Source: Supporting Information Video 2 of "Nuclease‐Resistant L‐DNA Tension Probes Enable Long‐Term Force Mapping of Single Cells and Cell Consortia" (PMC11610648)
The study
The authors make fluorescent DNA probes that report the pulling forces of cultured cells. They compare ordinary D-DNA with its mirror image, L-DNA, in serum-containing medium, which contains DNA-cutting enzymes.

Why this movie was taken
To test reversible hairpin probes on small movements of the cell edge. A-10 myoblasts, cultured in 20% serum, are imaged 18 h after seeding on L-DNA or D-DNA surfaces. Each probe carries a cRGD ligand for integrins and a fluorophore-quencher pair; a force of about 16 pN opens the hairpin and gives fluorescence. Separation of dye and quencher by probe cutting also gives fluorescence. The movie opens with a title card and scheme. In the D-DNA section, brightfield is left and the probe fluorescence ("force map", false colour, apparently purple low to yellow high) right; the L-DNA section is presumably laid out alike. The white box marks a region of interest at the cell edge. Dim image edges and corners come from uneven TIRF illumination. A clock is printed, but its units are not stated. Scale bar 10 µm.

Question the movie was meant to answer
How does the fluorescence on each probe surface relate to the cell and to movements of its edge over time?

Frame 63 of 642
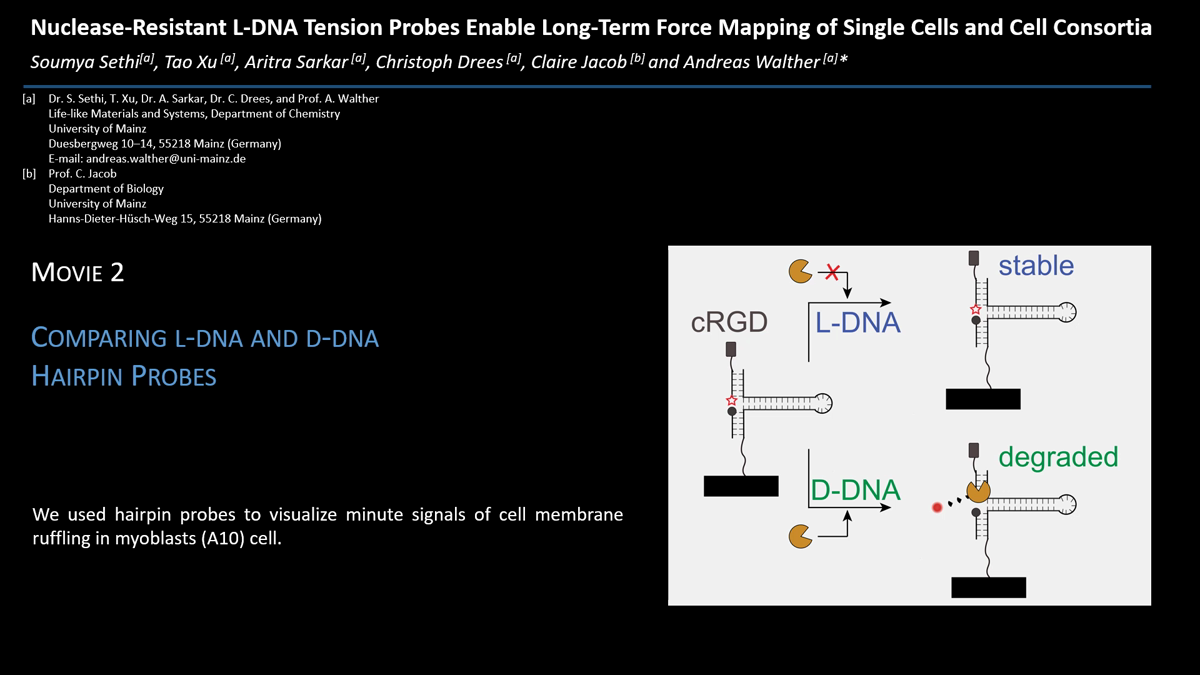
An A-10 myoblast grips its substrate through integrins, which bind the cRGD ligand on each probe and connect through adaptors such as talin to contractile actomyosin. In migrating cells generally, actin polymerization pushes the edge outward, while retrograde flow and myosin pull on new adhesions behind it; ruffles form where the protruding membrane fails to stay attached and lifts. Here each integrin pulls on a DNA hairpin. Above about 16 pN the stem should unzip, separating dye from quencher, and when the pull eases it can refold and go dark, so the signal could follow brief edge forces.

Serum nucleases threaten that readout. Their chiral active sites suit natural D-DNA but fit its mirror image poorly. A cut can free the dye from its quencher and give light without force; it can also remove the ligand, leaving integrins nothing anchored to pull. The experiment therefore asks whether fluorescence tracks the cell and its edge on each surface.

No cell is shown yet. The opening scheme draws the intact hairpin closed, dye beside quencher, with the nuclease blocked on L-DNA but cutting D-DNA and releasing a bright dye. That is the authors' model, still to be tested against the cells' signal.

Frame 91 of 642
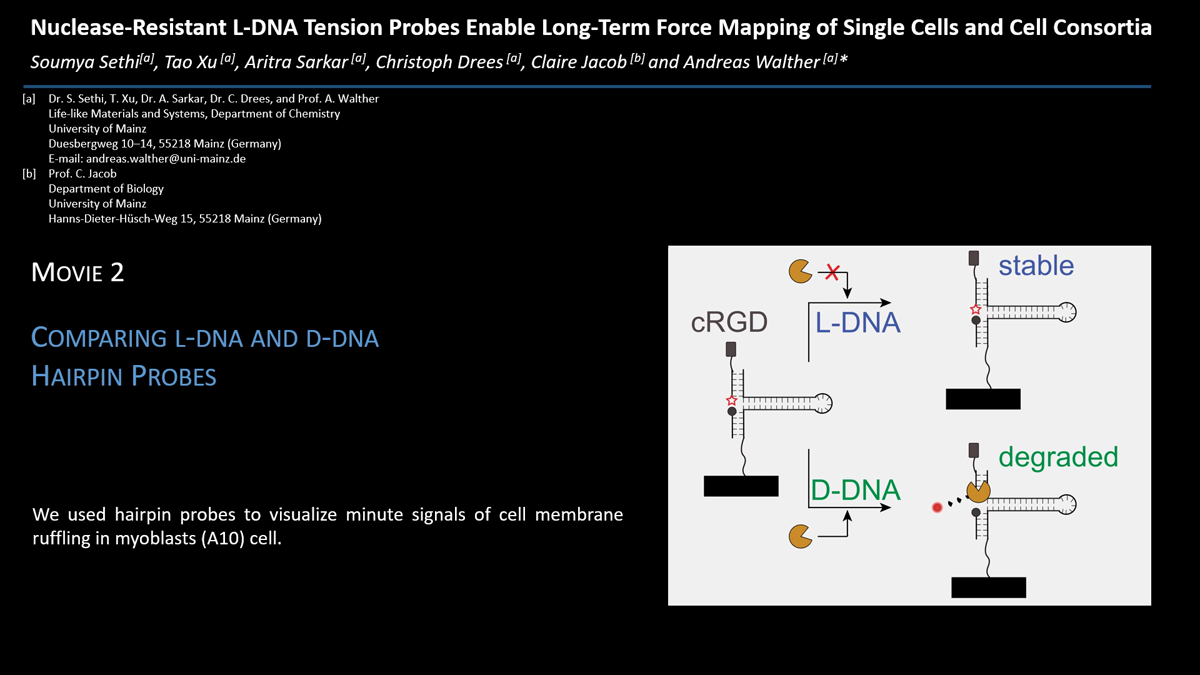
No myoblast has come into view yet, and the title card and scheme are unchanged, so this interval adds no evidence about force or probe cutting. The scheme does make one point useful for what follows: on D-DNA the dye is freed while the hairpin stem is still folded, so this light would need no integrin pull.

That gives a test for the cell images. Intact probes should light only where integrins pull, beneath the cell and especially near its edge, and should dim again as adhesions let go. Cut probes cannot refold into a quenched state, so their light should ignore the cell outline and edge movements, although freed dye could drift away and leave the surface darker.

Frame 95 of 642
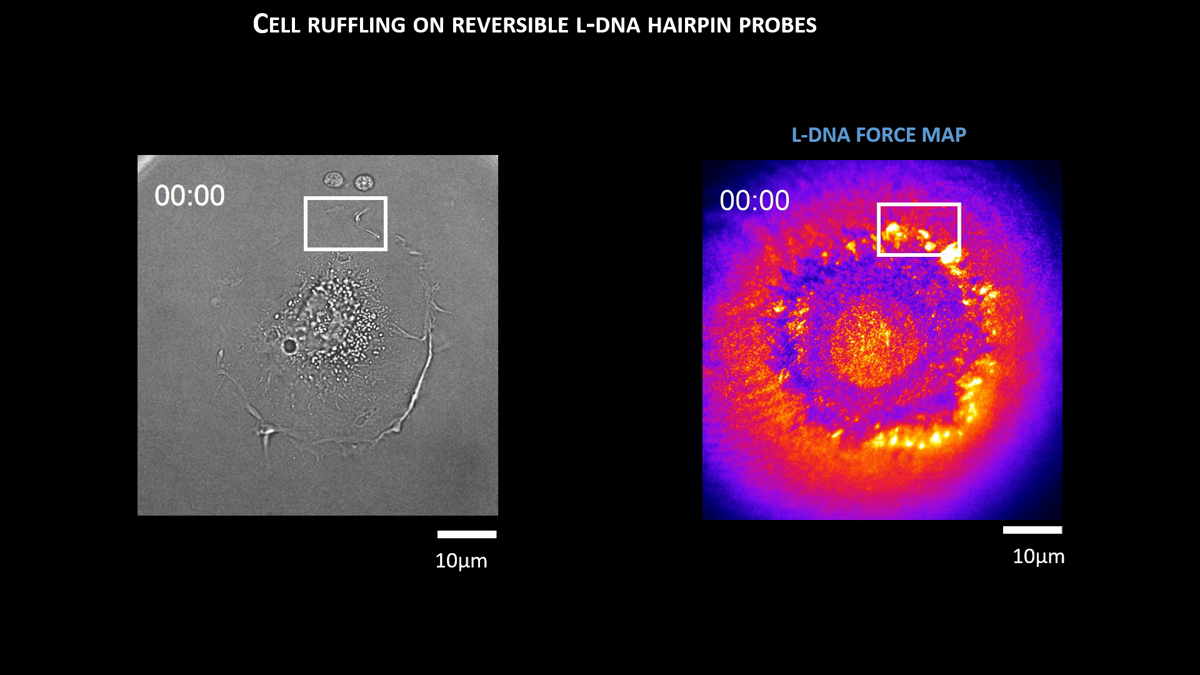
A spread A-10 myoblast on L-DNA is pulling hardest at its periphery. Short, bright, partly radial patches of opened probe line much of its rim, strongest along the lower and right margins, where they sit at or just inside the brightfield edge. This fits adhesions loaded by actin bundles and myosin pulling inward. The boxed edge also carries bright patches beside thin membrane folds that may be ruffles. This is the movie's first time point, so it shows where probes are open but not whether they refold.

Between the rim and centre lies a dim zone, probably with few loaded integrins. The granular central disc, about 15 µm wide, lies roughly under the nucleus; it could be weaker adhesions, internalized probe or autofluorescence.

My earlier expectation of light only under the cell was too strict: the surface outside glows more than the dim zone. Incomplete quenching is likely, with probe loss under the cell another possibility, so local contrast at the edge is the better force evidence.

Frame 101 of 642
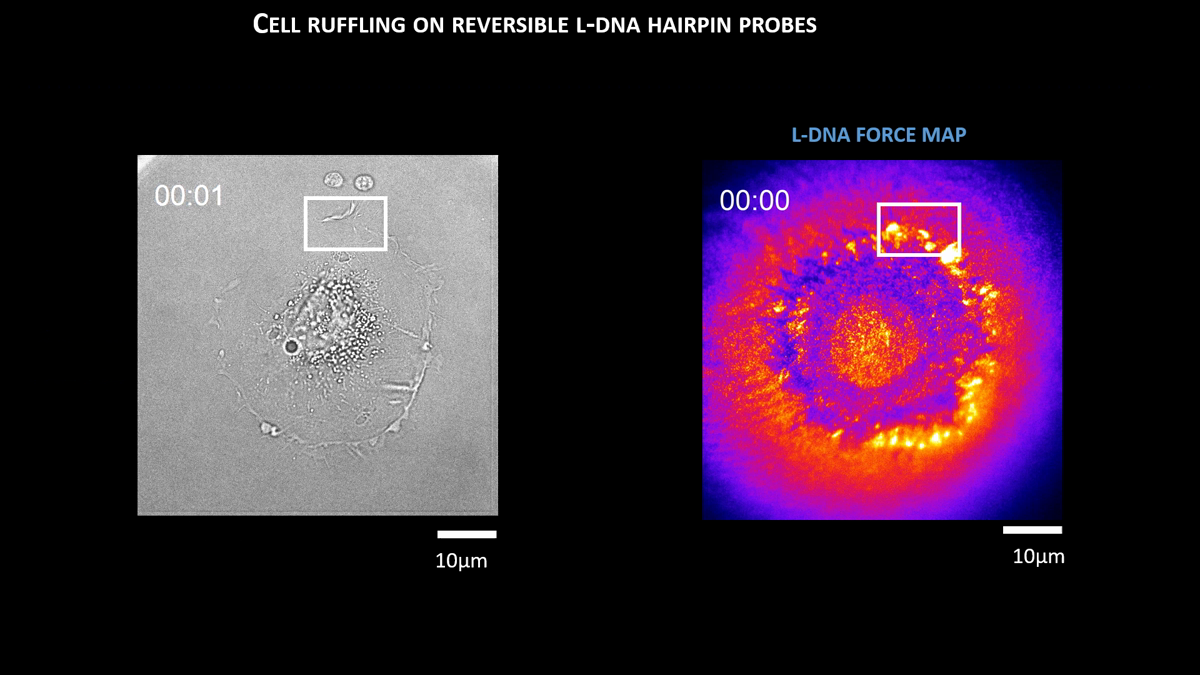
The myoblast is rebuilding its edge while its overall footprint stays almost the same, as expected when membrane ruffles turn over above a cell that remains attached. Within one clock unit, the hooked fold in the boxed edge gives way to a longer, curved one lying along the margin. The thick ridge on the right margin thins and breaks up, and short bands appear just inside it, pointing toward the centre. At the lower left, an outward spike is replaced by compact, rounded knobs.

Probably Arp2/3-driven actin polymerization keeps pushing up membrane that is poorly anchored, and retrograde flow folds it back; the inward bands could be collapsing ruffles or actin-rich ribs. Two time points cannot separate a moving fold from a newly formed one.

The force map still reads 00:00 and is unchanged, so it has not yet caught up with the brightfield. Its stillness says nothing about whether these edge movements open or close hairpins.

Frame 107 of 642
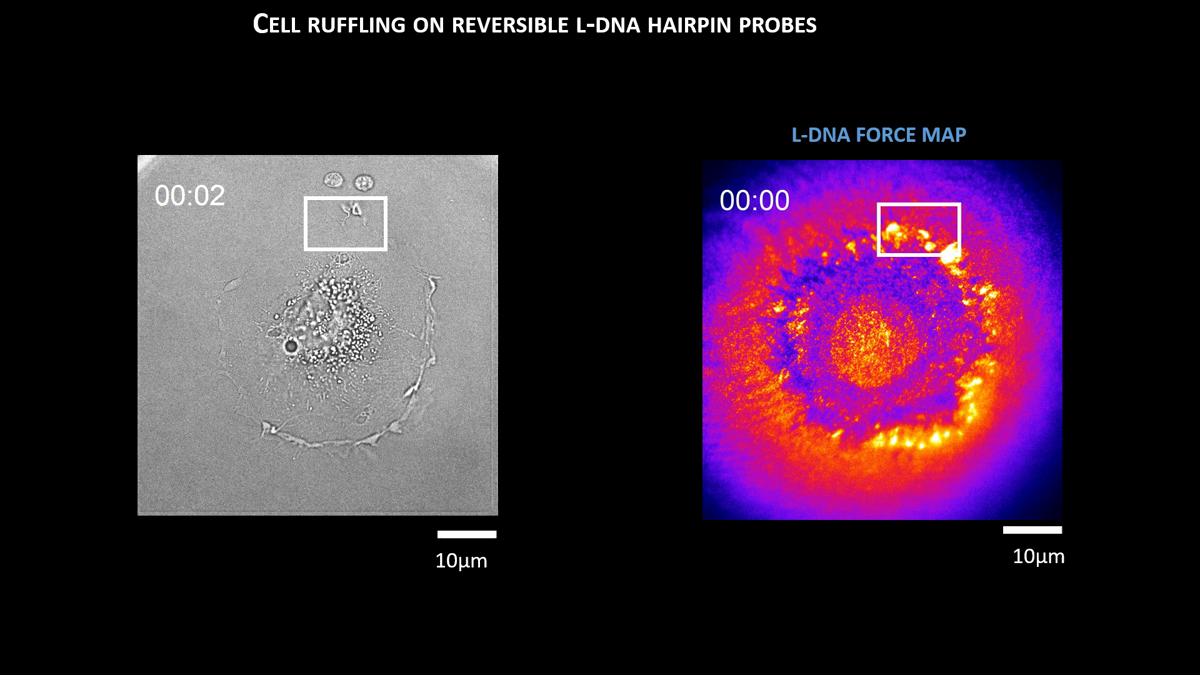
The myoblast's ruffles live for about one clock unit or less, while the attached margin beneath them holds its place. In the boxed edge, the long curved fold has become a compact loop with fine threads trailing toward the cell centre, as if the raised membrane had crumpled back on itself, although a newly formed fold would look the same. The short inward bands on the right have vanished, which favours collapsing ruffles over lasting actin ribs. The right and lower margins now carry a more continuous thick ridge, and many of the fine outward projections along the lower margin have gone or shortened.

Probably actin polymerization keeps lifting the membrane and retrograde flow keeps gathering it at the rim, while adhesions stop the whole edge from retracting. The granules around the nucleus also shift, consistent with transport by motors.

The force map remains at 00:00, so whether adhesion forces change with this ruffling is still untested.

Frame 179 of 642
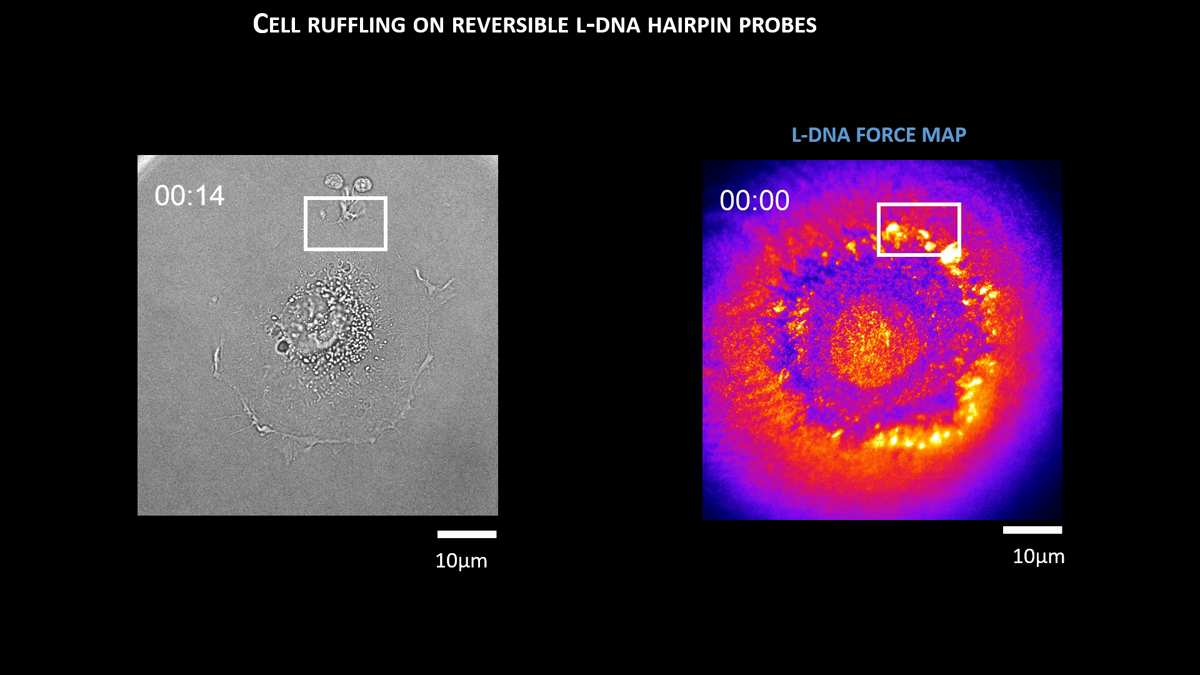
The myoblast keeps ruffling for another twelve clock units without giving up ground: its rim stays in nearly the same place while the site of strongest folding shifts around it. The thick ridge on the lower right becomes a continuous band along the lower margin, then thins and breaks up as folds strengthen at the lower left and a branched fold rises at the upper right. Local bursts of Rac- and Arp2/3-driven actin assembly probably start and die out around a rim held by adhesions; a travelling actin wave is possible, but the sampling is too coarse to tell.

In the boxed edge, folds repeatedly form and collapse at one spot, alternating between branched sprays and compact knots. A small, closed ring stands just inward of the knot at 00:08, is still there beneath a fold at 00:09 and is gone by 00:10. It could be a macropinosome closing from a ruffle, or the base of a curled fold. Strands reach toward the two round bodies outside from about 00:04 and thicken from 00:10 to 00:14, perhaps sticking to them.

The force map is still held at 00:00, so these cycles cannot yet be compared with hairpin opening.

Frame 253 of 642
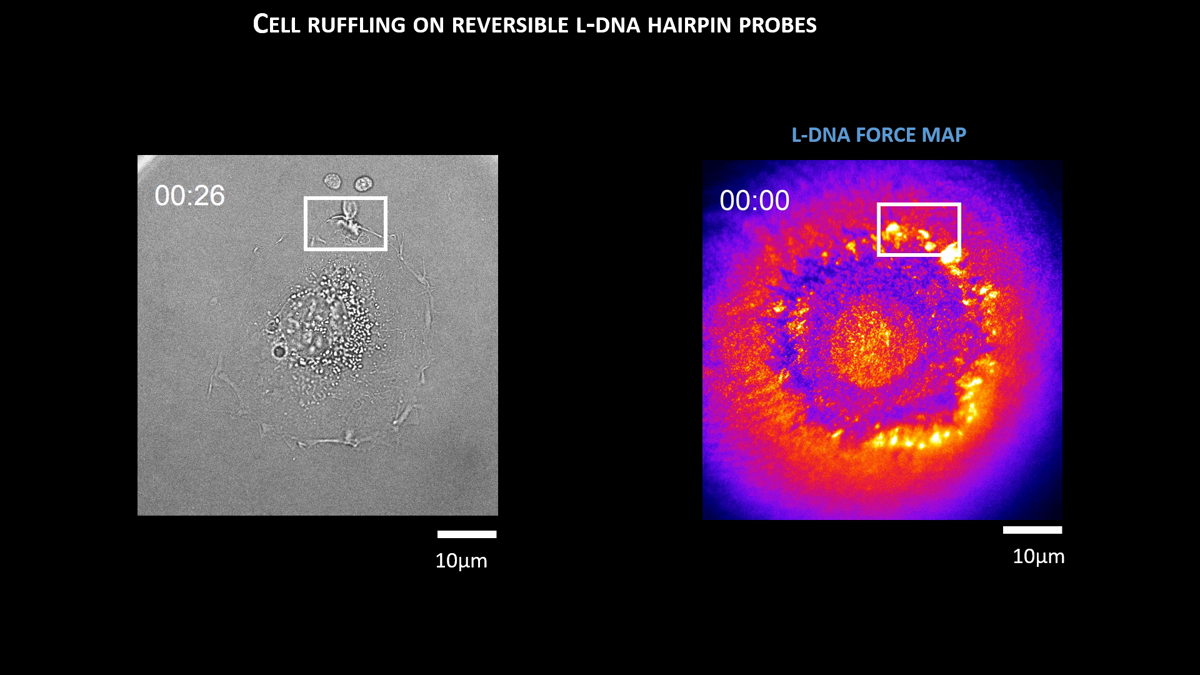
The myoblast now has one persistent ruffling site and a rim that ruffles only intermittently. In the boxed edge, membrane folds at every time point and more strongly from about 00:16: a spray collapses into a knot, reopens as a broad fan for a few clock units, then gathers into a knot with a loop toward the round bodies outside. Elsewhere bursts are brief. The right margin's fold flattens along the rim, nearly vanishes around 00:20 to 00:22 and returns as a chain of short folds, while the lower ridge fragments and partly re-forms. The footprint hardly changes, so adhesions probably still hold the rim.

Sustained local Rac and Arp2/3 activity could explain the hotspot. Contact with the round bodies may have helped start it, but the strands reaching them thin out after about 00:16, just as ruffling becomes strongest, so continued contact is not clearly needed. A cluster of small rings on the hotspot's inward side persists from about 00:20 to 00:26, which strengthens the macropinosome idea, although curled folds could look similar and the rings do not move inward.

The force map remains at 00:00, so the hotspot's early bright patches cannot be linked to its later ruffling.

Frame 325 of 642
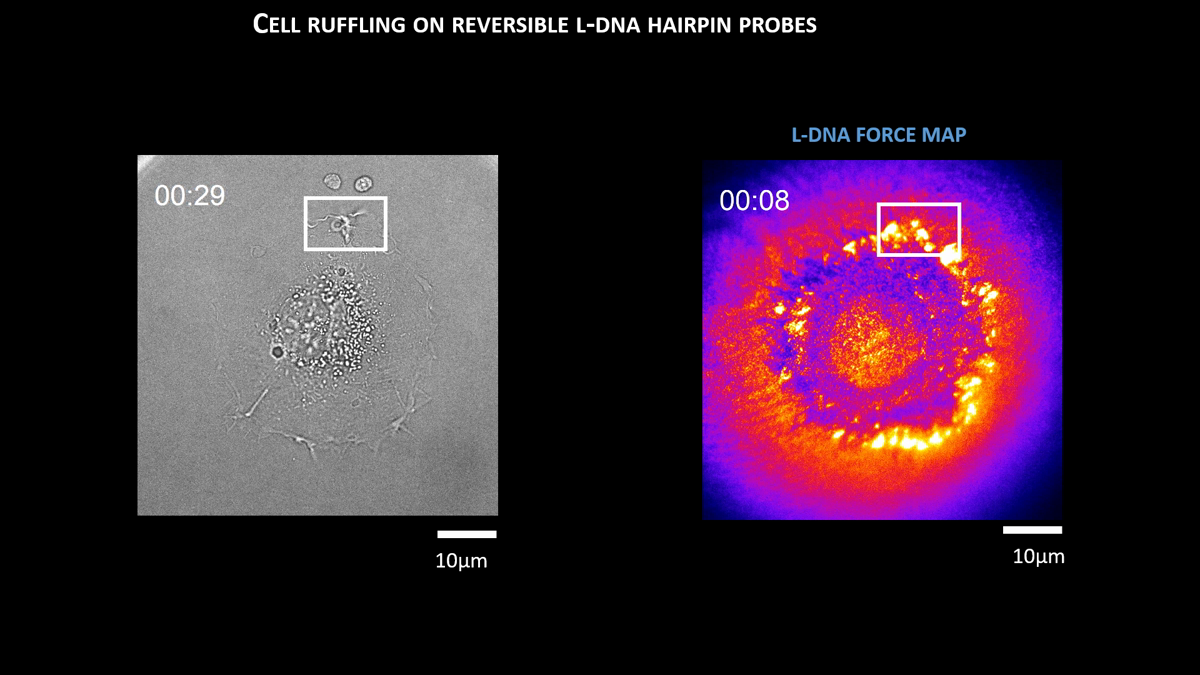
The myoblast loads more integrins around nearly its whole rim, and its adhesions hold their pull for longer than its ruffles last. The force map now runs from 00:00 to 00:08. Most bright patches stay in place and keep nearly the same pattern from one clock unit to the next, whereas rim folds were largely redrawn within one unit. This supports the earlier idea that loaded integrins anchor the rim while loosely attached membrane folds above it. In other cells, single integrin pulls lasted tens of seconds (PMC11345772), so a lasting patch probably contains many integrins that let go and re-engage.

Patches brighten on all sides, fastest in the first few units, and the area of bright patch grows by more than a third. A new patch appears within the boxed edge, outward of the older ones. Probably talin-linked adhesions there recruit more integrins or take more myosin load, opening more hairpins. Light outside the cell stays almost constant, so general probe cutting does not explain the gain. One small patch at the top of the left rim appears by 00:02 and has begun to fade.

The brightfield meanwhile reaches 00:29, where the boxed ruffle forms a looped knot, and then holds, so force should be compared with brightfield at matching clock times.

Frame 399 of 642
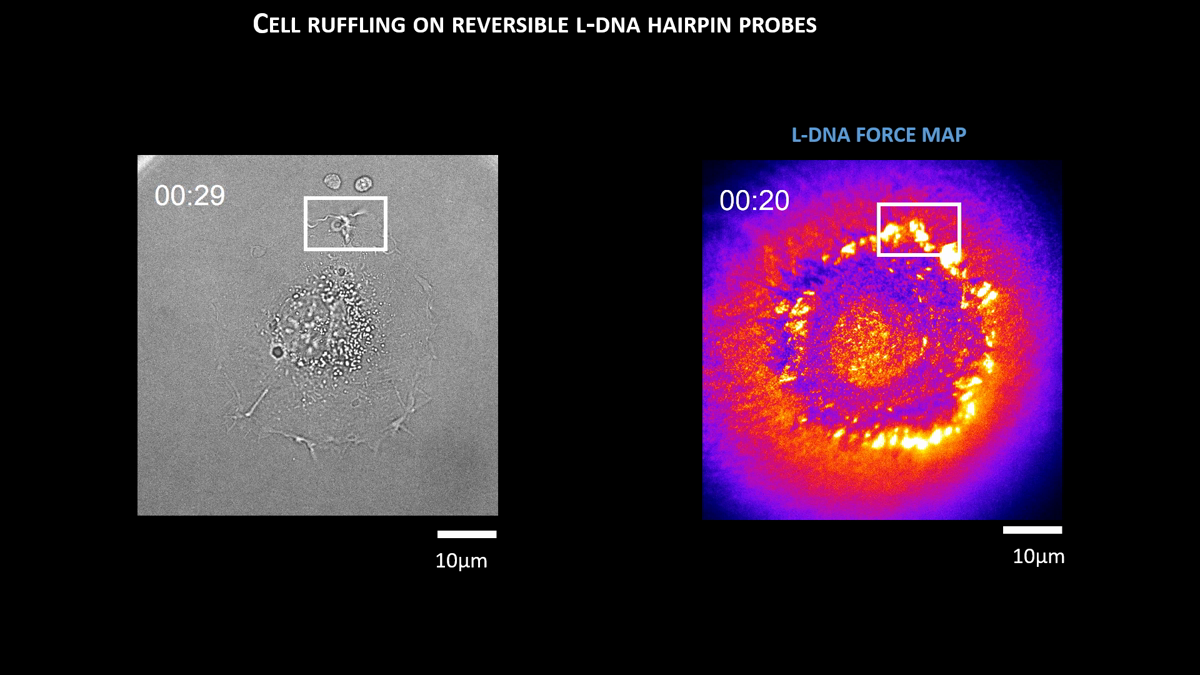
The myoblast is renewing individual rim adhesions while the ring they form stays in place and strengthens slightly. From 00:08 to 00:20, several patches at the left rim lengthen into short, partly radial streaks, probably as adhesions grow along actin bundles under myosin load. Close beside them, others lose their light: the small patch at the top of the left rim, first clear at 00:02, is gone by about 00:12 while its neighbour brightens, and the compact patch furthest out on the left becomes weaker and mottled. An inner spot along the lower margin also fades. General bleaching would not spare the neighbours, so this fits local unloading with hairpins refolding as adhesions disassemble; removal of the probe at those spots would look the same. The lower right rim stays strongly lit.

In the boxed edge, the newer patch brightens until about 00:13 and merges with older ones, while at matching clock times the brightfield folds collapsed and reopened repeatedly. Force and ruffling therefore share this site but not each cycle: adhesions beneath probably stay loaded, and membrane above turns over faster. The steady cell-shaped ring, over an unchanging surround, argues against widespread cutting as its source.

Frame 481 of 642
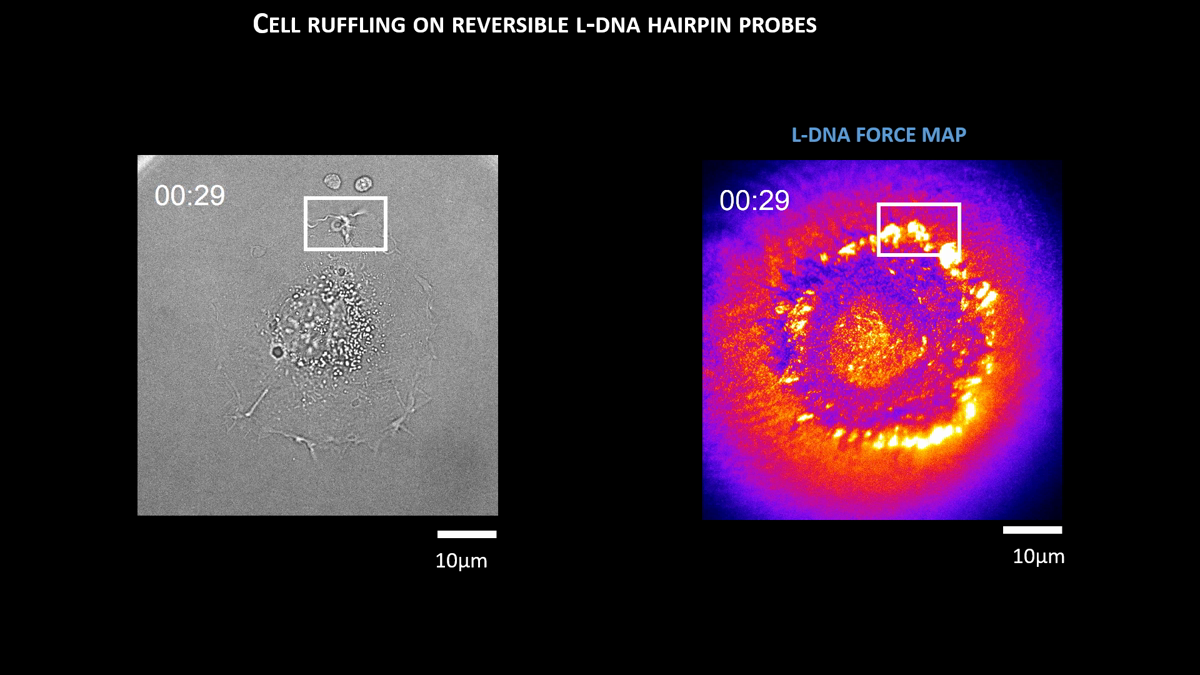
The myoblast ends the L-DNA sequence still gripping through the same ring, with adhesions being added at some points and lost at others from 00:20 to 00:29. Along the lower left margin, a patch of opened probe appears from about 00:24 and becomes distinct by 00:29, probably as a new adhesion recruits integrins and takes myosin load. Patches at the lower right broaden and brighten. Meanwhile two small spots just inside the lower margin fade into the background, one between 00:21 and 00:25 and the other more gradually. They fit released adhesions whose hairpins refold, although removal of the probe cannot be excluded. The left-rim streaks persist.

In the boxed edge, the patches broaden only slightly, although at matching times the brightfield fold gathered into its looped knot. Over the whole sequence both ruffling and probe light increase here, but their step-by-step changes do not match. This supports slowly changing adhesions beneath faster membrane turnover. Hairpins opening and closing with individual ruffles have not been shown.

The persistent, patchy rim signal favours force on largely intact probes, but only the D-DNA surface can show what cutting would change. The final held image adds no evidence.

